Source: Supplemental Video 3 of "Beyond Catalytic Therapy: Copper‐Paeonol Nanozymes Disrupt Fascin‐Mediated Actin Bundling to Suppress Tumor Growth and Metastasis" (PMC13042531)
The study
The authors make nanozymes (CuPaeNs) from copper ions and the plant phenol paeonol, and test how they affect the growth, shape and movement of tumour cells, mainly B16 mouse melanoma cells, in culture and in mice.

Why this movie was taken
It belongs to a set of four videos, apparently one per treatment: PBS (control), paeonol, CuCl2 and CuPaeNs. The caption does not name the treatment. If the videos follow the order in the methods, this one is CuCl2, but that is unsure. B16 cells were seeded in 96-well plates, grown for 24 h, treated, and then observed for another 24 h on an Operetta CLS high-content imaging system with automatic tracking in Harmony software. Single panel: cells are grey on black (imaging mode not stated), with coloured outlines, tracks and arrows overlaid. The colours appear to separate individual objects rather than report a marker. No clock or scale bar is visible; the frame interval is not stated.

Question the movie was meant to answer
How do B16 cells move, and how does the area they cover change, during observation under this treatment?

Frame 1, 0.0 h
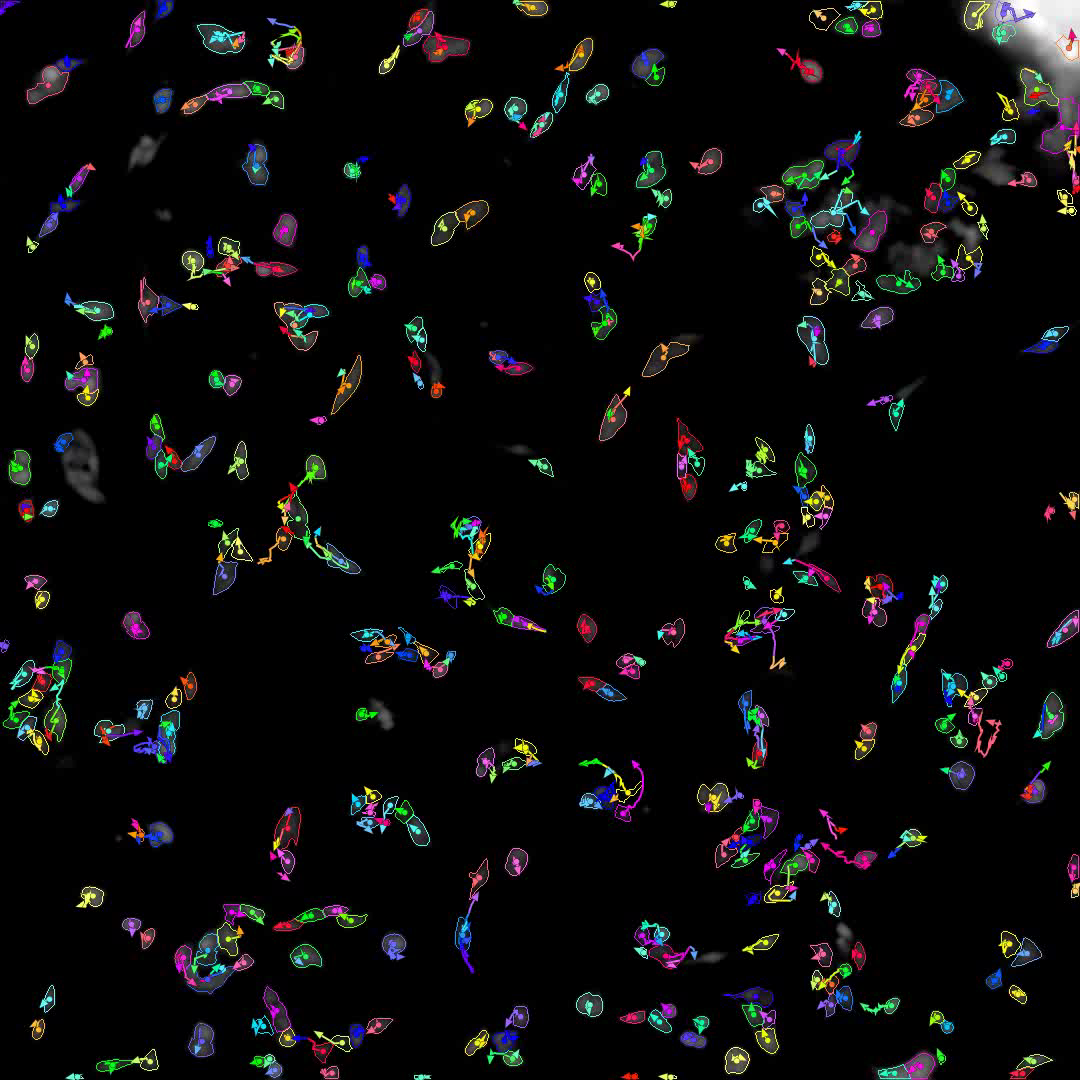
These are B16 mouse melanoma cells, an adherent, motile line growing on plastic. In culture, such cells usually migrate by pushing out actin-driven protrusions, gripping the substrate through integrins and pulling the rear forward with myosin. Division adds cells, while spreading or rounding changes the area each one covers. The experiment asks how one treatment, possibly CuCl2, alters this balance. Excess copper can drive redox stress and, once imported into cells, disturb mitochondrial proteins, so slowed movement, retraction or death would be plausible, but none can be inferred from a single frame.

At the start, the population is subconfluent, covering about 15% of the field, with wide spaces that leave room to migrate and proliferate. Many cells are elongated or spindle-shaped, consistent with attachment and polarity, while others are compact and rounded, which could mean weak spreading, preparation for division or early stress. Cells also sit in short chains and loose clusters, including a ring-like group around dim, unoutlined material that may be out-of-focus cells or debris; a bright, strongly blurred mass at the nearby corner is probably floating or piled-up cells. The long tracks already drawn probably show each object's whole tracked path, so they do not yet show when cells moved. Several outlines appear to subdivide continuous cell bodies or clusters, so outline number and area are imperfect measures of cell number and spreading.

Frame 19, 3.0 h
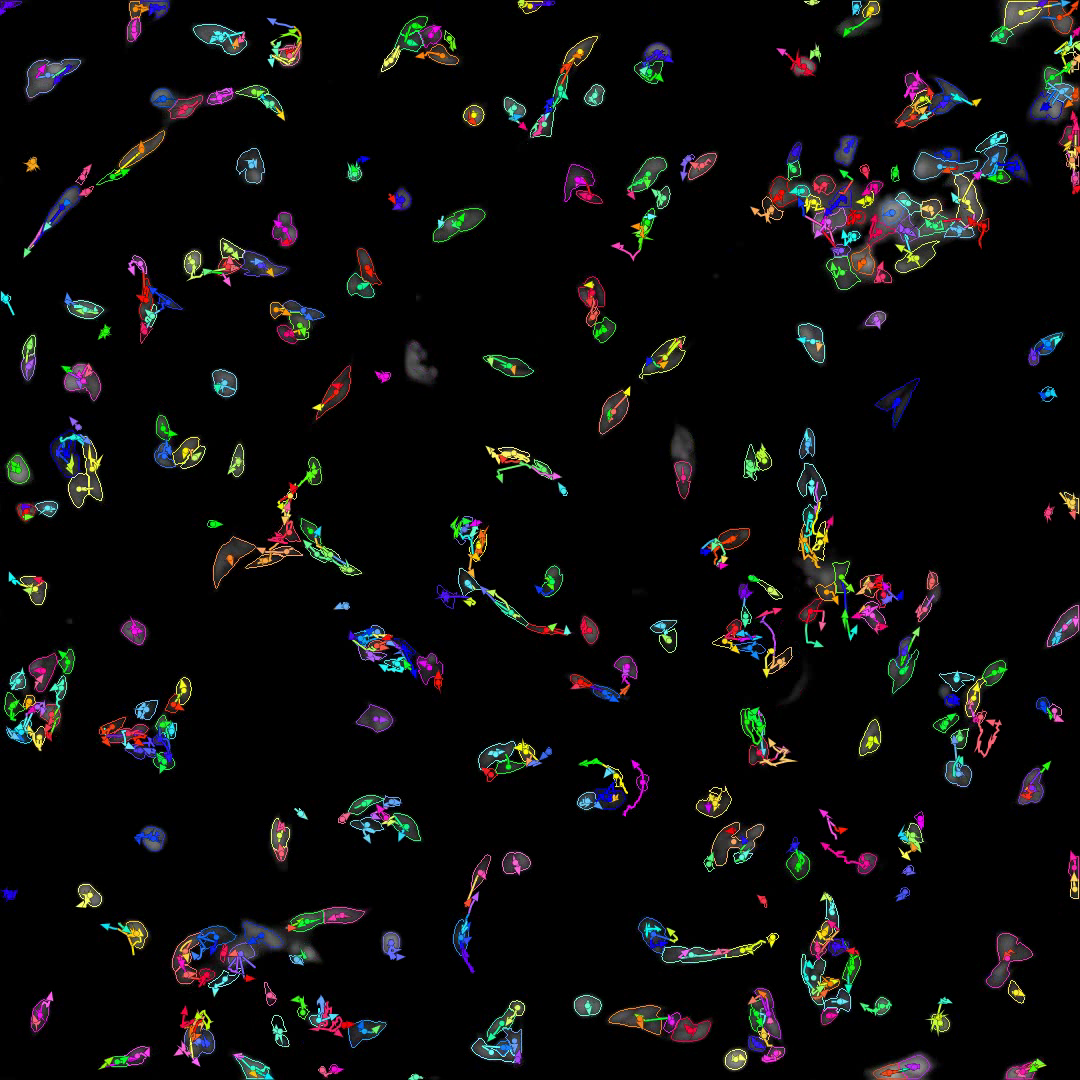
Over these three hours the melanoma cells mostly hold their positions and reshape locally. Many isolated spindle and compact cells stay almost where they were, so adhesion is largely intact, and the field shows no general rounding or detachment. The area covered stays near 14–15% of the field, so neither retraction nor net expansion is evident. That argues against rapid, widespread toxicity, but does not exclude slower copper stress.

The loose cluster changes most. Its ring-like arrangement gives way to a more compact, shifting mass, and some material in the middle is now outlined. Cells probably crawl over and pull on one another there, although loosely attached cells settling or drifting through focus would look similar. To the right of the branched chain, two spindles join end to end by about 2 h into a thin curved strand, probably by protrusion and capture.

Divisions cannot be counted from new outlines, because unchanged bodies are repeatedly split or merged by the software. Some tracks keep the same course throughout, as expected if each shows an object's whole tracked path.

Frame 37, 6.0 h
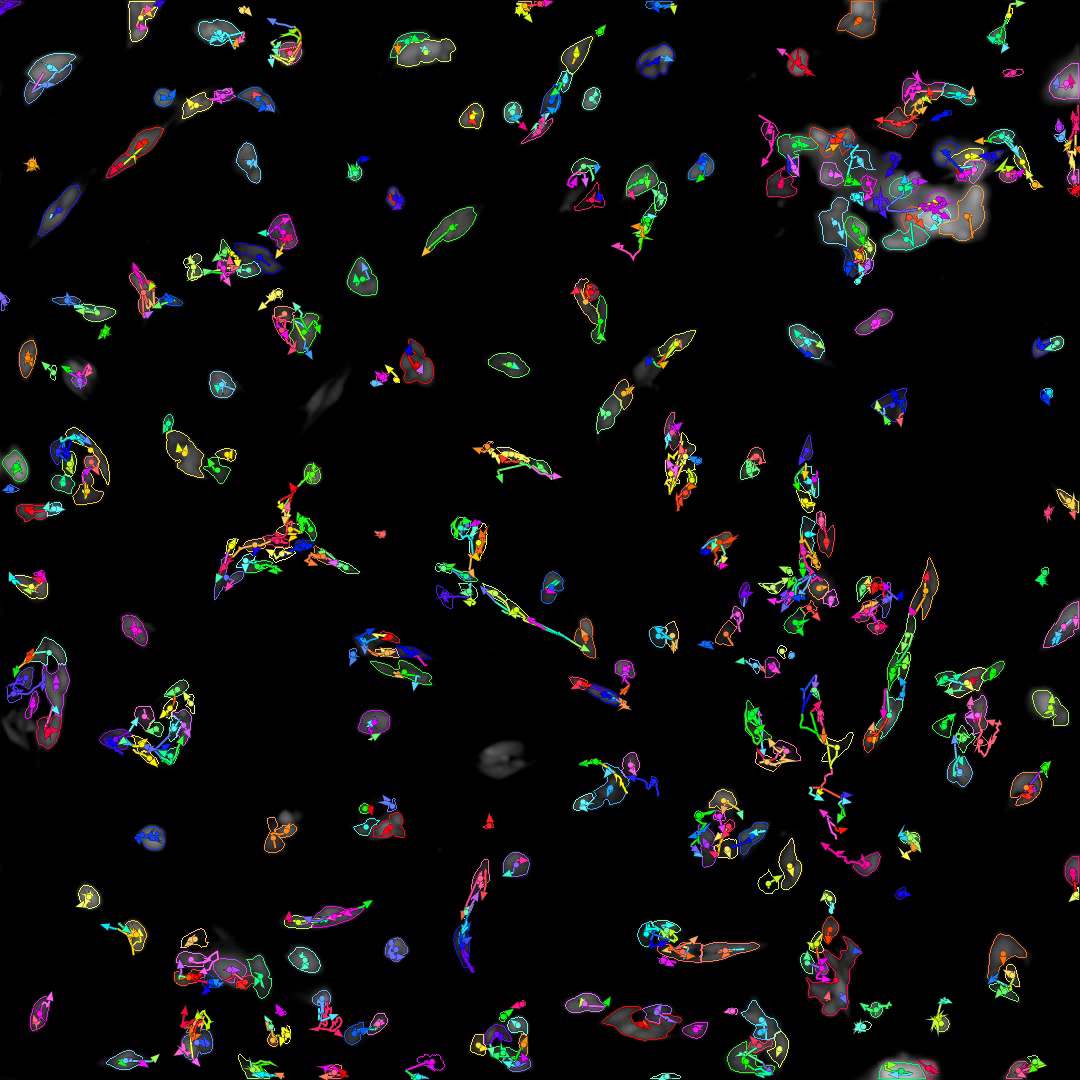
The melanoma cells keep remodelling in place, with the strongest changes where they touch one another. In the loose cluster, cells gather into a thicker mass. After about 4.5 h, large, blurred, rounded bodies dominate its edge and middle, suggesting that cells are piling up or loosening from the plastic. Contractile cell-cell pulling or weakened adhesion could do this, and these frames cannot separate the two.

Elsewhere, cells make longer linear contacts. The curved strand near the branched chain straightens and reaches a compact neighbour by about 4.2 h, probably under actomyosin tension. Right of the vertical chain, a spindle lines up end to end with its upper neighbour by about 4 h and meets a compact cell below by about 5 h.

One dim cell truly migrates: it leaves the cells below the base of the vertical chain and slides steadily down the open gap, broadening sideways into a crescent. That shape suggests a wide lamellipodium at its leading edge, so protrusion, traction and rear release work in this cell.

Most isolated cells stay attached and nearly stationary, so widespread toxicity is still not evident. Some dim bodies simply lose their outlines, so measured area can fall without retraction or death.

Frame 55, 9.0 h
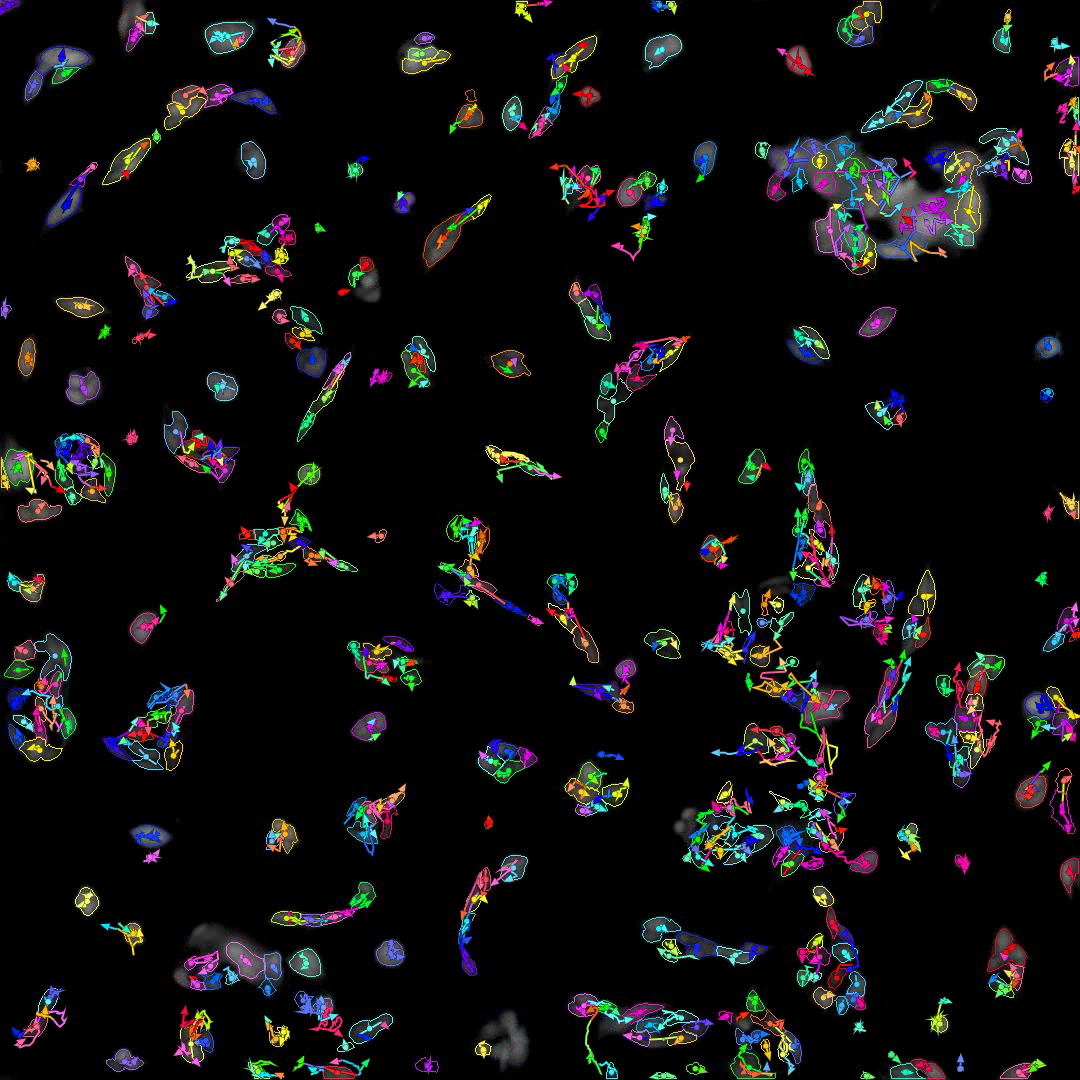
The melanoma cells combine real migration with exchange of contacts, most clearly around the vertical chain. The dim crescent-shaped cell keeps crawling down the gap until about 7.7 h, so the treatment has not blocked motility in every cell. From about 6.5 h a broad, bright, blurred body also leaves the chain's base and travels about two body lengths, with its largest steps between 7.5 and 8 h. It moves together with a rounder partner on a thin bridge and sits out of focus, so it may be a loosely attached cell or clump being dragged as much as crawling.

Contacts are provisional: the straight strand near the branched chain loses its far cell by about 7.5 h, and that cell later touches another neighbour. The arc-shaped group below the chain merges with nearby cells by 8–9 h. The large aggregate stays thick and blurred but reopens a central gap, so its compaction is reversible.

Division is now probably visible. In the row of spindles near the lower edge, a spindle rounds up by 7.8 h, shows paired round lobes at 8.0 h and flattens again by about 8.3 h. Beside the merged group, a cell becomes one bright sphere at 8.8 h and two at 9.0 h. This brief rounding and pairing fits mitosis better than a dying cell's blebs. The covered area has begun to rise, to about 18% of the field.

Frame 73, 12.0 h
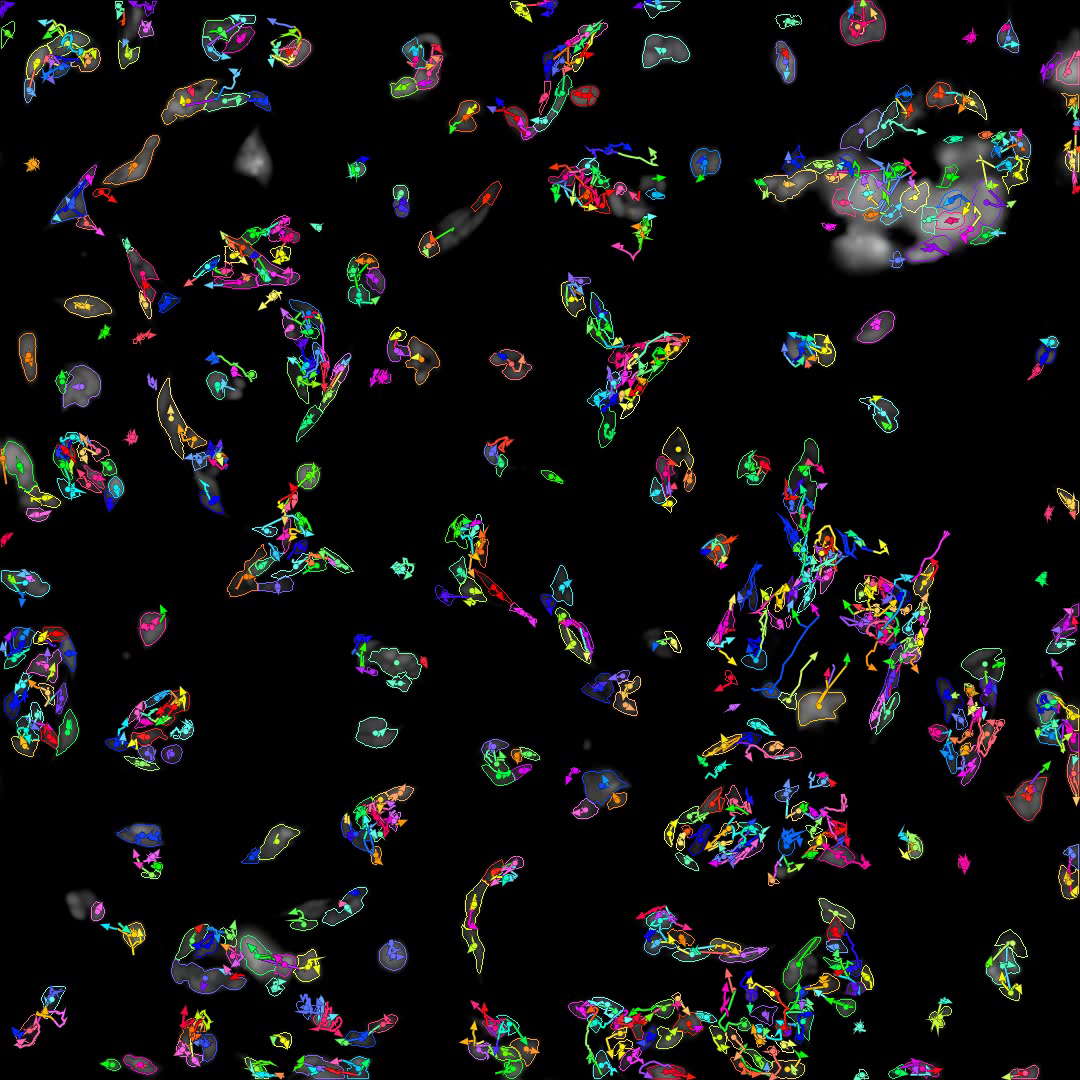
The melanoma cells keep adhering, migrating and probably multiplying, so activity persists at 12 h. By 9.3 h elongated outlines replace the two round bodies beside the merged group, as daughters respreading after division would look. Below the large aggregate, an isolated spindle that doubled by 9 h is now a compact group of about three or four bodies with no neighbour close enough to have joined it. The covered area rises from about 18% to 21% of the field.

Contacts also extend. Right of the vertical chain, previously separate spindles and a small group join from about 10 h into one long strand. Elsewhere a compact group meets a neighbouring spindle to form a column. Near the left-hand ring of cells, one cell stretches into a long spindle by 11 h, which implies working actin protrusion and adhesion.

The large aggregate closes its central gap again and thickens from 10.5 h into blurred lobes, while thin, spread cells extend from its left edge. Outer cells probably grip the plastic while the core piles up or loosens.

Not every cell elongates: an end-to-end pair draws into a compact group, by contraction, division or both. Sudden long tracks may be mislinked neighbours.

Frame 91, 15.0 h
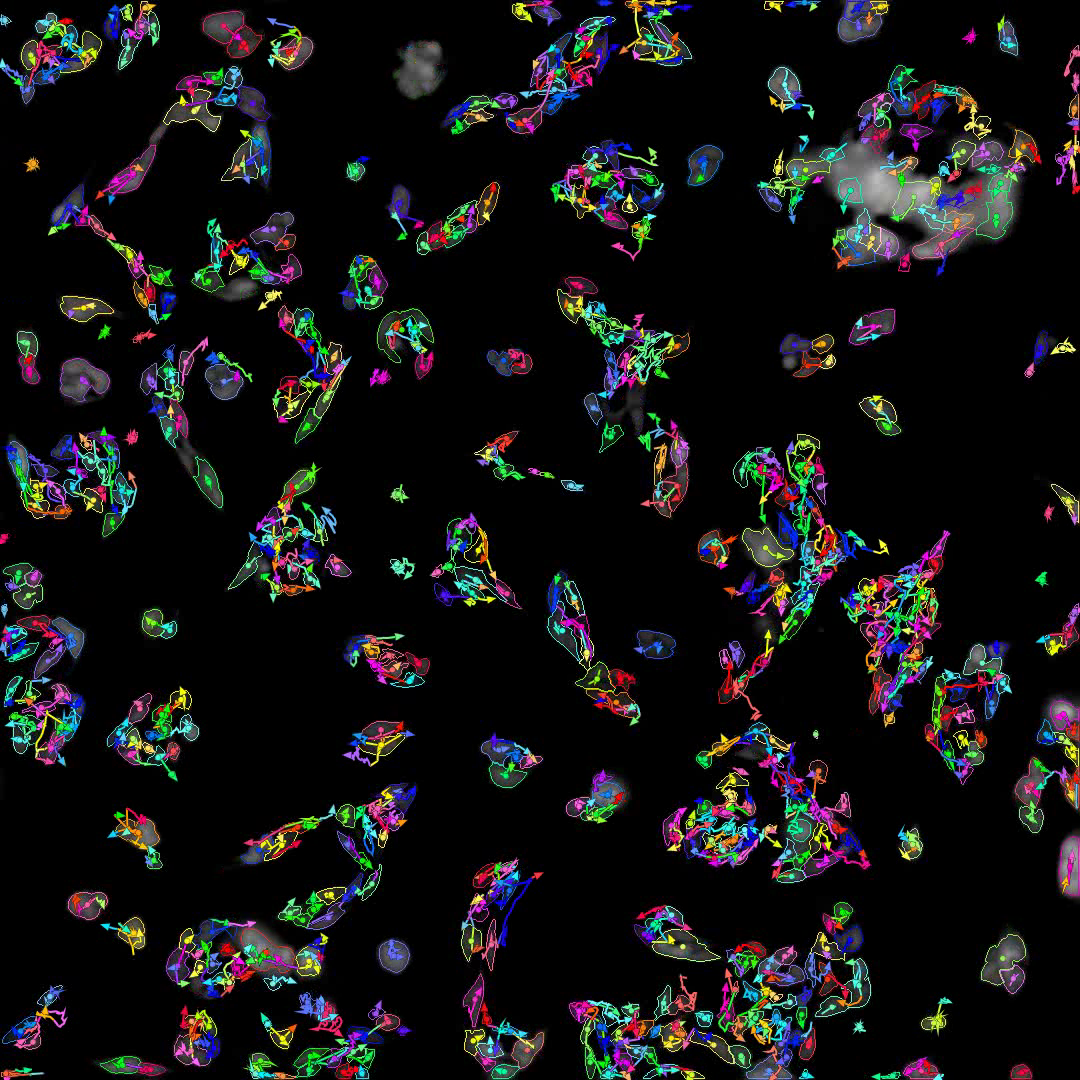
The melanoma cells are multiplying and linking into longer multicellular strands, so adhesion and traction persist at 15 h. Covered area climbs from about 21% to 27% of the field. Isolated groups that have met no neighbour have also nearly doubled in area since about 3 h, so growth in place, probably by division, accounts for much of the rise.

Below the vertical chain, the broad blurred body that left earlier moves back up from about 12.5 h and reaches the chain's branching base by 13.5 h. It lingers there, then between about 14.7 and 15.0 h passes across the chain to its other side in large steps. Crossing over attached neighbours while out of focus suggests it rides above them as a loosely held cell or clump rather than crawling on the plastic.

Near the upper left, separate spindles and a triangular cell become joined through thin processes, and lower down three small groups form a curved strand from about 13.5 h. Protrusions probably capture neighbours, then actomyosin tension aligns them.

The large aggregate stays blurred and keeps reshaping. At 15 h one compact group becomes lumpy and blurred, and the group grown from the isolated spindle shows round lobes; mitotic rounding, loosening or blebbing could explain these, and a single frame cannot establish death.

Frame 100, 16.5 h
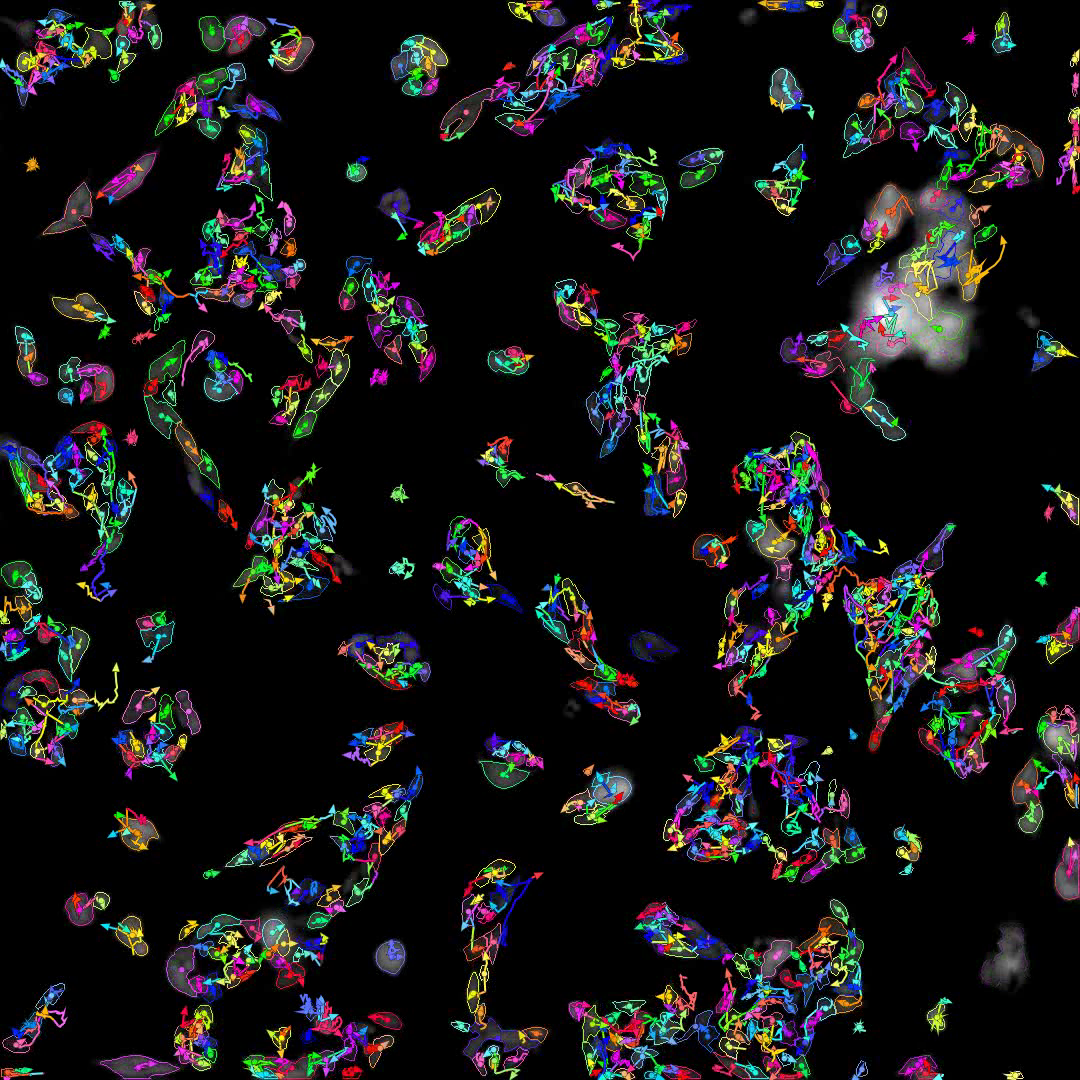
The large melanoma aggregate is moving as a loosely held, connected mass rather than as separately crawling cells. By 15.7 h its left side has come away and a lobe has reached the isolated spindle below. Within the next step, about 10 minutes, its bulk swings from across the gap to along it, onto the spindle and the nearby compact group, then largely settles. Cells at its former left edge and upper arc stay on the plastic, so the core probably lost anchorage on one side and was pulled or recoiled toward its remaining contacts. Actomyosin tension could drive this, though passive drift of a poorly attached mass is also possible.

Elsewhere contacts still turn over: the upper-left triangular group loses its thin link to the neighbouring spindle, while the cluster below it becomes denser. The covered area keeps rising, to about 31% of the field, as groups widen.

The lumpy body and the lobed group seen at 15 h both regain compact outlines, which argues against death and fits brief rounding, in some cases perhaps for division. By 16.3 h a small group near the lower right has become lumpy and blurred in the same way, so such rounding or loosening may be transient.

